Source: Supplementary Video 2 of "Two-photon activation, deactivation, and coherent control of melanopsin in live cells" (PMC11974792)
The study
The authors use ultrashort near-infrared laser pulses to try to drive melanopsin, the photopigment of intrinsically photosensitive retinal ganglion cells (ipRGCs), by two-photon absorption, and follow intracellular calcium in cultured cells and retina.

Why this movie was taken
It belongs to the retina experiments. Retinae isolated from mice older than P21 whose ipRGCs express eGFP were bulk-loaded with the calcium indicator Calbryte-590 (brighter when calcium rises) and given 9-cis retinal and, unless stated otherwise, synaptic blockers. ipRGCs were found beforehand by GFP, which does not appear as a separate colour here. One raster-scanned near-infrared beam both stimulates and images, at about 1.63 frames per second, so illumination lasts throughout. Two panels, probably two fields of view, are side by side. The blue-white-red scale is not explained; it presumably runs from low to high signal. White arrows (one left, five right) presumably mark cells of interest. Movies were denoised by deep learning. Clock 00:00 to 01:00 (min:s). Scale bar 50 µm.

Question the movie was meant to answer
Does the calcium signal change during illumination, in which cells, and with what time course?

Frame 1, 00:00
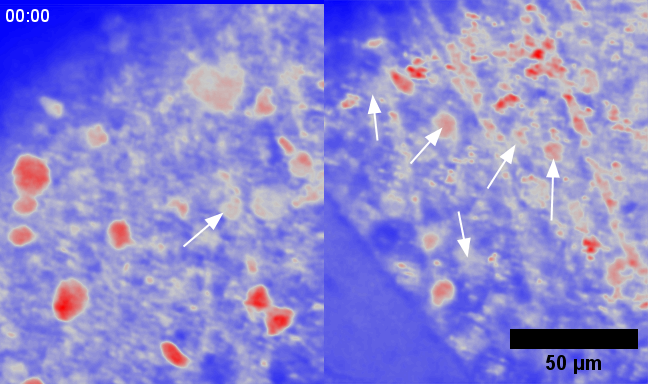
This is living isolated mouse retina, probably filmed at the ganglion cell layer, where somata sit among neurites and glial processes. A few ganglion cells here, the ipRGCs, make melanopsin and so sense light themselves. From other work, melanopsin signals through a phospholipase C cascade that opens TRPC channels in M1 cells, with other channels added in other subtypes [PMC10712949]; depolarisation and spiking then open voltage-gated calcium channels, which carry most of the calcium rise [PMC3146487]. Firing starts about two seconds after light onset [PMC6396282]. Added 9-cis retinal supplies chromophore, and synaptic blockers, if used here, limit rod and cone drive. The test is whether near-infrared pulses can start this cascade by two-photon absorption.

At time zero the Calbryte-590 signal is already very uneven. In the left field several somata, the larger about 14 µm across, are strong, and the arrowed cell stands about a quarter above the surrounding neuropil. In the right field two arrowed somata stand about 40–60% above it and the other three less clearly, so marked cells may already hold calcium above rest. Elongated bright strands there could be axon bundles, glial processes or vessel-associated cells. Strong cells need not be active: uneven dye uptake or damage-raised calcium would look the same. Because the imaging beam is also the stimulus, this frame is not a true dark baseline; only change over time will be informative.

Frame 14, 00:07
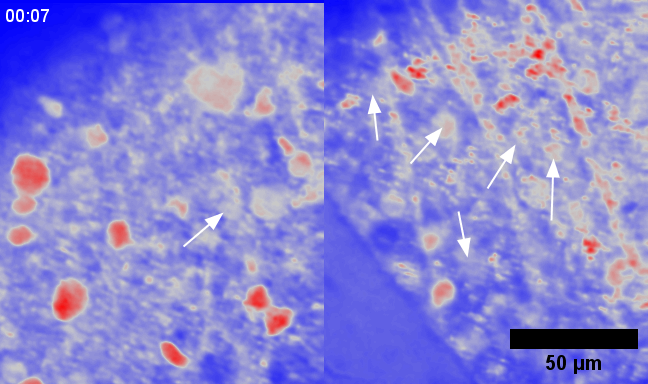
All six marked cells lose calcium signal under the beam rather than gaining it. The fall starts with the first frames, without a hold, and is steepest then: by eight seconds five of the cells have lost about 10–13% of their displayed signal and the sixth, the faint cell near a small bright profile at the right field's upper edge, about 5%. The faint targets thus respond like the two moderate somata and the left cell, only less conspicuously. Nearby neuropil loses just 1–3%, and strong unmarked somata almost nothing, so general bleaching or a focus shift is an unlikely cause.

The selectivity suggests a state shared by marked cells. Calcium may have been raised by a very early response to the beam, or by light used earlier to find the cells, and is now being cleared by pumps and Na⁺/Ca²⁺ exchange as voltage-gated entry falls. Adaptation or depolarisation block could cut that entry. Since these cells presumably carry eGFP, bleaching of any eGFP leaking into this channel would also be selective. There is no melanopsin-type rise yet.

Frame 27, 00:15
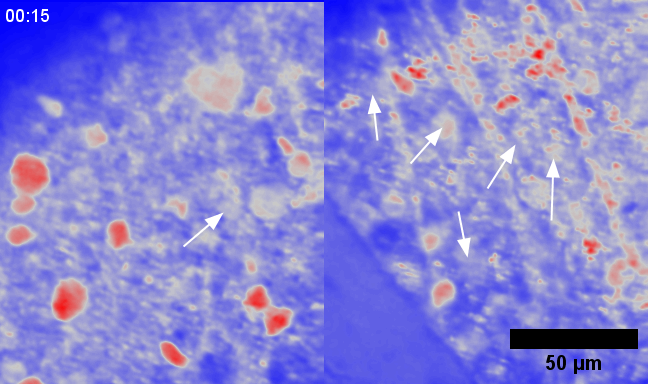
The marked cells are still losing calcium signal, but at different rates. The left cell and one of the two moderate somata in the right field have nearly levelled off, losing another 1–3% since 00:07, close to the neuropil's 1%. The other moderate soma and two faint targets, the one beside it and the one near the small bright profile at the upper edge, lose a further 5–7%. If this is calcium extrusion approaching balance with resting entry, the cells differ in how quickly entry stops or pumps work; bleaching of leaked eGFP could also run at different speeds if cells lie at different depths. Eight more seconds of beam bring no rise.

Strong unmarked somata hold steady, so continuous scanning is not visibly loading cells with calcium through heating or photodamage. The small unmarked profile at the upper edge turns and shifts by about a micrometre as it brightens, so local movement could explain it.

From other work, melanopsin responses can lag by seconds in dim light, so weak two-photon activation could still be building. Alternatively, the signal at the start was itself a response that is now ending; these frames cannot separate the two.

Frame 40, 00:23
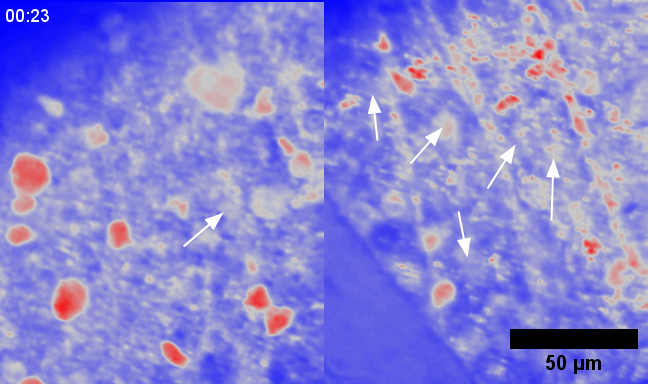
The marked cells approach a calcium plateau over another eight seconds of scanning. The two moderate right-field somata still stand clearly above the neuropil, by roughly 40% and 25%, while the left cell and the lowest target exceed it by only about 10%. Five of the six now lose no more than about 2%, little faster than the neuropil; the faint target between the others and the rightmost soma is slower, losing about 3%. Entry and extrusion therefore appear close to balance in most, with no delayed rise after 23 seconds of beam.

This weakens the idea of a slow response still building, but does not exclude it. If the starting signal was a melanopsin response, it was brief: in other work, ipRGCs adapt only modestly and keep firing through 60-second light steps [PMC6396282]. Strong adaptation, depolarisation block or ineffective two-photon drive could all leave calcium this low.

Unmarked somata and strands are also stable, so cumulative photodamage remains unsupported. The small profile near the right field's upper edge brightens as it moves about 2 µm while its neighbours stay put, which favours movement over a calcium rise; it may be a loosely attached cell or fragment.

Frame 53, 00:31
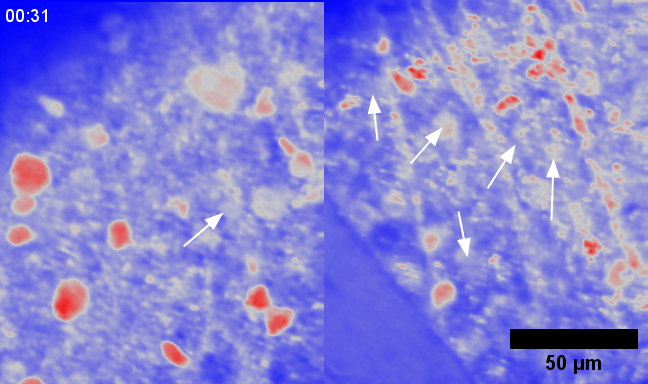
The marked cells have reached a calcium plateau, with no rise after half a minute of continuous scanning. Since 00:23 their signal changes by under 1% in four of them and by 1–2% in two, close to the slow drift of the neuropil. The two right-field somata that began brightest keep standing above it, and the left target and the others remain close to neuropil level. Resting entry and extrusion therefore appear matched. A slowly building melanopsin response is now harder to support, although very weak two-photon drive could still need longer. The early fall also shows no rebound, so there is no sign of repeated calcium bursts in these cells so far.

Strong unmarked somata and strands hold their signal, so neither progressive calcium overload nor general bleaching is evident. Only the small profile near the right field's upper edge changes, becoming smaller and dimmer as it shifts by about a micrometre. Its earlier brightening has not been sustained, which fits a loose cell or fragment turning or drifting through the focal plane better than calcium signalling.

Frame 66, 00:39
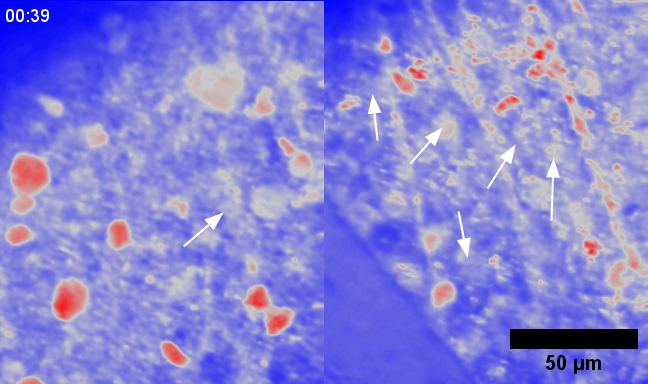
An unmarked cell in the left field, roughly 30 µm from the arrowed target, abruptly raises its calcium. It is lost in the neuropil until about 00:33, climbs over roughly three seconds to a peak near 00:37 about 15% above its earlier level, then falls back by roughly a third by 00:39–00:40. The rise is centred on a compact region about 9 µm across, which fits a soma. Because the outline does not shift and neighbouring somata stay unchanged, calcium entry explains this better than movement or refocusing. The faster rise and slower fall suggest a spike burst opening voltage-gated calcium channels, followed by extrusion, probably in a ganglion cell or displaced amacrine cell; denoising may have stretched both phases.

No other soma fires with it. A much smaller spot, about 4 µm, among the right-field strands brightens at a similar time but then moves, so drifting material is likelier. Since the event comes over 30 seconds into a constant beam, it looks spontaneous, although a delayed light or heat effect remains possible. It shows that the indicator can report a rise here, and keeps open that the early fading of marked cells was the tail of earlier activity. The marked cells themselves remain low, with no melanopsin-type rise.

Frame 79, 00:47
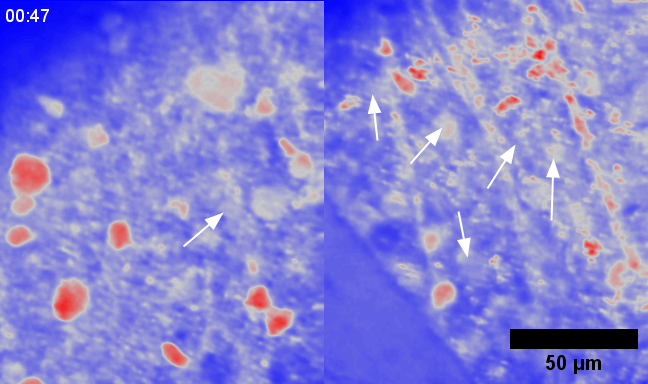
One marked cell, the faint target just below the loose profile in the right field, probably takes up calcium again. From about 00:41 its signal climbs by some 6–7% over four to five seconds, recovering about half of what it lost early on, and holds to 00:47. The rise fills the same place as its early fall, and the gap between it and the loose profile does not brighten, so spill-over from that moving profile is unlikely. Renewed spiking or recovery from adaptation would fit; bleaching of leaked eGFP could not produce it. Because the other marked cells do not join in under the same beam, it is not a shared light-locked response, though a very late melanopsin response in one cell remains possible.

The unmarked left-field cell that fired at about 35 seconds recovers only partly. Its soma fades quickly to 00:42, then levels off as a vague pale patch with roughly half of its rise remaining, so some calcium entry may persist after the burst. It shows no second rise. Strong unmarked somata and strands are steady, so neither calcium overload nor spreading activity is evident.

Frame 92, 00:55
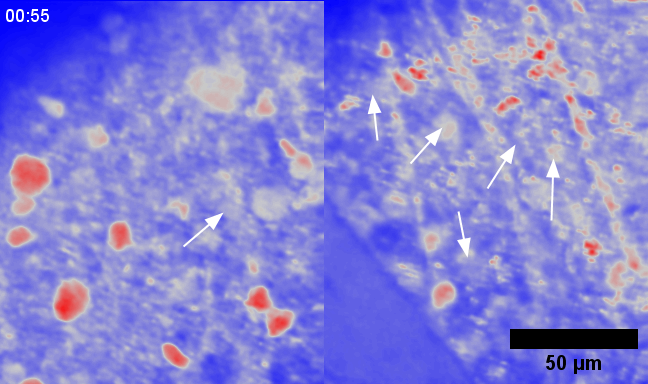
The marked cell below the loose profile slowly loses part of the calcium signal it regained at 00:41–00:46, dropping about 2% by 00:55, as expected if renewed entry is ending and extrusion is catching up. A second marked cell, the soma at the rightmost arrow, begins to brighten from about 00:53–00:54. Its gain is only a few per cent so far and would have to persist to count as calcium entry, but it runs against a slowly falling neuropil. The two cells start about twelve seconds apart, which suits independent spiking better than a shared light-driven rise. The other marked cells stay low, including the left target.

The left-field cell that fired at about 35 seconds stays a vague pale patch, still above its earlier level, and has not fired again, which favours an isolated burst over repeated light-locked drive. Strong somata and strands also hold, so nearly a minute of beam has produced no visible calcium overload.

The change all six marked cells share is still their early fall. Whether this was decay from a response at beam onset or from earlier activity, or partly bleaching of leaked eGFP, cannot be settled without a pre-stimulus baseline.

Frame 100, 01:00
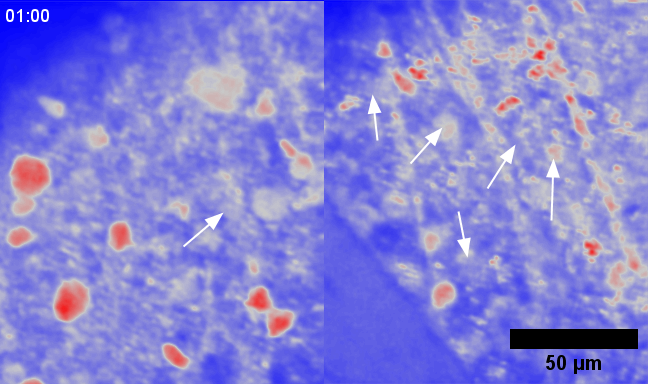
One marked cell, the soma at the rightmost arrow, takes on calcium through the last seconds. Its signal has climbed steadily since about 00:54 and is still rising at 01:00, by about 7% over the soma and about 11% at its centre, while its outline holds still and the neuropil drifts down. It has regained nearly a third of its early loss. The rise now meets the persistence I asked for, and denoising can stretch but hardly invent a ramp this long. At its centre it approaches the size of the left-field transient at 35 seconds but develops more slowly. Renewed spiking or recovery from adaptation would explain it; a very late melanopsin response is possible but weakly supported, since the other marked cells stay low or keep fading under the same beam.

Over the full minute, all six marked cells fall early and then level off, and two of them rise again at different times, with no sustained rise shared among them. The fall could be decay of a fast response at beam onset or of earlier activity, with eGFP bleaching a possible contributor, but bleaching cannot explain the later rises. Strong unmarked cells stay nearly steady throughout, so a minute of scanning causes no visible calcium overload.

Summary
In ipRGCs, light-activated melanopsin drives a phospholipase C cascade that opens TRPC channels in M1 cells, with other channels added in other subtypes [PMC10712949]. Depolarisation then admits calcium, which pumps and exchangers remove. Here the Calbryte-590 signal is highest at 00:00 in all six arrowed cells and falls from the first frames, without a hold. Two right-field somata show it most plainly; the left cell and the three faint targets do the same. By about 20 seconds they have lost roughly 10–20% of displayed signal, some levelling off within five to ten seconds and others more slowly, while neuropil loses about 2% and strong unmarked somata hardly change. A plateau follows, as if resting entry and extrusion were balanced. At about 00:34 an unmarked left-field cell rises over roughly three seconds, probably after a spike burst, and recovers only about halfway. Two marked cells then rise again: a faint right-field one from about 00:41, which slowly fades, and the rightmost soma from about 00:54, still climbing at 01:00. Continuous scanning causes no visible widespread calcium overload.

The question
Partly. Calcium signal does change during illumination: all six marked cells fall from 00:00, most of it by 00:15, stay low at 00:31, and two partly recover separately by 00:47 and 01:00. Most unmarked cells do not change. The selectivity, and the shared start in what are probably two separate fields, favour decay of a fast response at beam onset, or of one evoked by earlier light, over chance spontaneous activity. However, no onset rise is visible, melanopsin-driven firing usually takes about two seconds to start [PMC6396282], and there is no pre-stimulus baseline. Selective bleaching of leaked eGFP could mimic the fall, and arrows may have been placed on cells chosen because they changed. The movie cannot show that melanopsin caused the signal, or that two-photon absorption did; that needs dark baselines, power dependence and melanopsin-deficient cells.

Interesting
1. All marked cells, and hardly any others, lose signal from the first frame under a constant beam. If this is a response, it is unusually transient, since ipRGCs adapt only modestly over 60-second light steps in other work [PMC6396282]; strong adaptation, depolarisation block or calcium-channel inactivation could explain it. Bleaching of eGFP leaking into this channel remains a serious alternative. Confidence is high for the fall and low for its cause. Test with dark gaps and repeat pulses, unloaded GFP cells and simultaneous electrical recording.

2. Two marked cells brighten again, one from about 00:41 and one from about 00:54, by roughly 6–7% each. Bleaching cannot do this, so it could be renewed spiking or recovery from adaptation. Confidence is moderate for the rises, low for their trigger. Test with longer recordings and raw, undenoised traces.

3. One unmarked cell fires alone at about 00:34 and keeps about half of its rise to the end. It is probably spontaneous, but could be a delayed light or heat response. I am fairly sure of the calcium rise, not its trigger. Test with repeated trials, tetrodotoxin, melanopsin antagonists and later cell-type staining.

